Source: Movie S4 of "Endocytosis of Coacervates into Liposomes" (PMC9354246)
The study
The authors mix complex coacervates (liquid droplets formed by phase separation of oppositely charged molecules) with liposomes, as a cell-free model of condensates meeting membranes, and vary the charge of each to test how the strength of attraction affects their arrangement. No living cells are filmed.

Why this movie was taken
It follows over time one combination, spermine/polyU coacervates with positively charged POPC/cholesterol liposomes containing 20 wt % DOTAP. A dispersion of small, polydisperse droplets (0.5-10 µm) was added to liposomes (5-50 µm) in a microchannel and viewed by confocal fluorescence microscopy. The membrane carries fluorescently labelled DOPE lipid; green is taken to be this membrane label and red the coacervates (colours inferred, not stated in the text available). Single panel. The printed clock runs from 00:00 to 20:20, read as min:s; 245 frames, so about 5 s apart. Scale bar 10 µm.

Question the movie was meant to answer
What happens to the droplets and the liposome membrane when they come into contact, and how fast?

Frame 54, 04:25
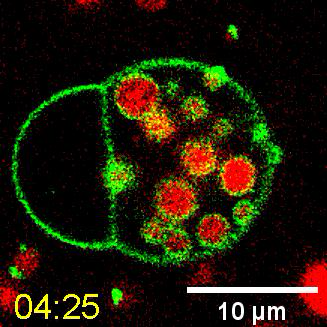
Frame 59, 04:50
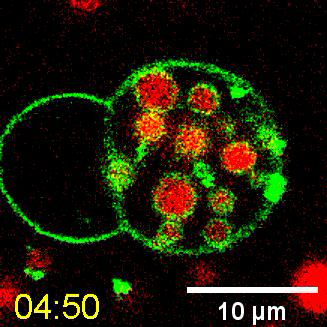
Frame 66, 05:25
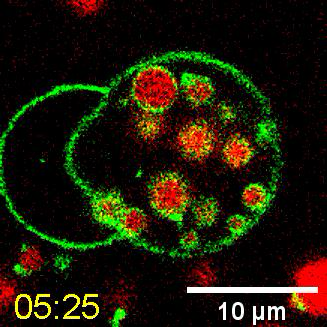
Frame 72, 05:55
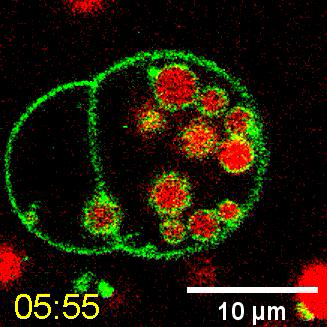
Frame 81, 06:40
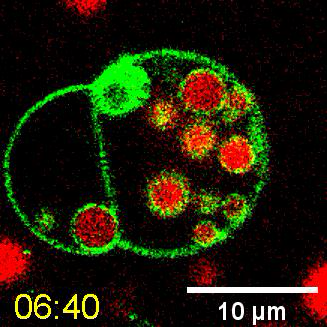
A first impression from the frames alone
Central droplets stay pinned while peripheral droplets roam. Seen: three hazy, lipid-mixed central droplets keep almost the same triangular arrangement, within about 1-2 µm, from 04:25 to 20:20. Meanwhile the brightest droplet travels several µm and small droplets come and go. A similar pattern of hazy droplets also holds from 00:30 to 03:25. Known: a free 3 µm sphere in water diffuses about 0.1-0.2 µm²/s, so it should wander several µm within a minute. Inference: these droplets are held, perhaps by unclosed necks to the bottom membrane, by adhesion through that membrane to the channel floor, or by caging from droplets below. Persistent tethers would mean that engulfed does not equal released. The notes treat the enclosed droplets as generally shuffling.

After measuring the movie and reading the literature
Some engulfed droplets stay pinned in place
In one artificial membrane sac, two or three of the droplets that look swallowed barely move for about 13 minutes while others of similar size wander, so looking swallowed does not show that a droplet has been set free; what holds them was not seen.

What could not be tested comes first: nothing in a single-plane movie shows what holds a droplet, and no neck or contact is visible. The cause is inference.

The stillness is real. In the last 13 minutes, 2 of 16 tracks in the larger compartment (B and C) are nearly motionless, 3 are intermediate (including A and the septum droplet W) and 11 move more. B covers 0.048 µm² in 60 s and 0.057 in 180 s, a flat, trap-like curve; the bright droplet, of similar size, covers 1.34 and 3.41. Spacings between A, B and C vary by about 0.2 µm. It is a range and not two clean groups, and short tracks overcount the movers.

Several results narrow the first reader's claim. Early on, only 3 of 5 droplets were nearly still, and one of the two mobile ones probably became B. The bright droplet was slower earlier. All three named droplets shifted by 1.2-2.0 µm at frame 46. So the hold can begin, or be reset.

That shift is informative. The liposome suddenly shrank, and the three jumped inward while the one cleanly measured outside droplet on the glass kept its place and brightness. In this single event they followed the liposome and not the floor. Gravity is too weak. Caging by droplets below stays possible, especially as B seems held only once the compartment is crowded.

I favour attachment to the liposome's own lower membrane, at about 60%, without choosing firmly between a closed neck, lasting partial wrapping and adhesion after release. The paper supports the second as an option: its Figure 2c and notes report lasting partial wetting at this composition. An open neck is not needed: in Movie S3 one droplet that survived the salt wash stayed within 0.2 µm for 88 frames. That is one droplet in one movie; the other two measured there gave poor fits, and Movies S5 and S6 do not count as strict repeats.

The figures and supplements that show this experiment (Figures 1, 2, S1-S6, S9-S10) contain no tracking of enclosed droplets. The nearest paper opened (PMC11187966) already says an engulfed condensate can stay joined by a closed neck; theory agrees, and free diffusion has served as a test of fission for silica particles. What is left as new is one unremarked, measured example. Photobleaching the coats or fast z-stacks would decide the mechanism.

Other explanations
1. Stuck to the channel floor through the membrane (about 15%). For: outside droplets on the floor are immobile. Against: frame 46. Re-sticking afterwards is not excluded.

2. Caging by neighbours in plane or beneath (about 20%; raised on rechecking, because B seems mobile when the compartment is sparse and held when it is crowded). Against: 3 of 5 droplets are nearly still in the sparse early phase; the A-W gap has near-lumen red signal (7.9 against 3.5-5.2), though the gap near the centre is higher (19.6), which may be haze from droplets below; one still droplet in sparse S3.

3. Gravity in a bowl, droplets otherwise free (under 5%): would allow 1.4-4 µm rms at assumed density excess and viscosity.

4. Tracking artefact or identity swap (under 5%): B and C are gap-free, and the same tracker finds roamers.

5. Open neck, the first reader's suggestion: not tested in S4. In S3 one enclosed droplet that survives the salt wash is still, so an open neck is not needed for stillness.

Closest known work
PMC11187966 (opened, passages) is nearest: for light-driven condensate endocytosis to be reversible, the engulfed droplet must stay joined to the mother vesicle by a closed nanometric neck. Same: full engulfment need not mean release. Differs: inferred from reversibility; no droplet motion in the passages read.

PMC9965763 (opened, passages): theory; complete engulfment with a closed neck, and negative line tension blocks fission.

PMC4311713 (opened, passages): silica nanoparticles diffuse freely in giant vesicles, read as fission. Same test, opposite outcome.

PMC9899248 (abstract only): simulated droplet engulfment, neck closure and fission.

PMC9354246 (opened): source.

Left as new: only an unremarked instance, in one liposome, of trapped and roaming engulfed-looking coacervates side by side, with numbers.

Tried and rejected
Dropped on rechecking: 'two populations' (the 16 tracks form a range); 'a comparable still set in frames 1-45' (2 of 5 mobile); 'repeats in 3 of 3 movies' (1 strict). Fits that ran away for W and the top droplet were replaced by the bounded split-pixel measure; there W is 0.034/0.253/0.307 and the top droplet 0.212/0.560/0.801 µm². Blob tracking in S3 mostly followed membrane texture and was replaced by ring matching. No neck can be resolved in a single plane.

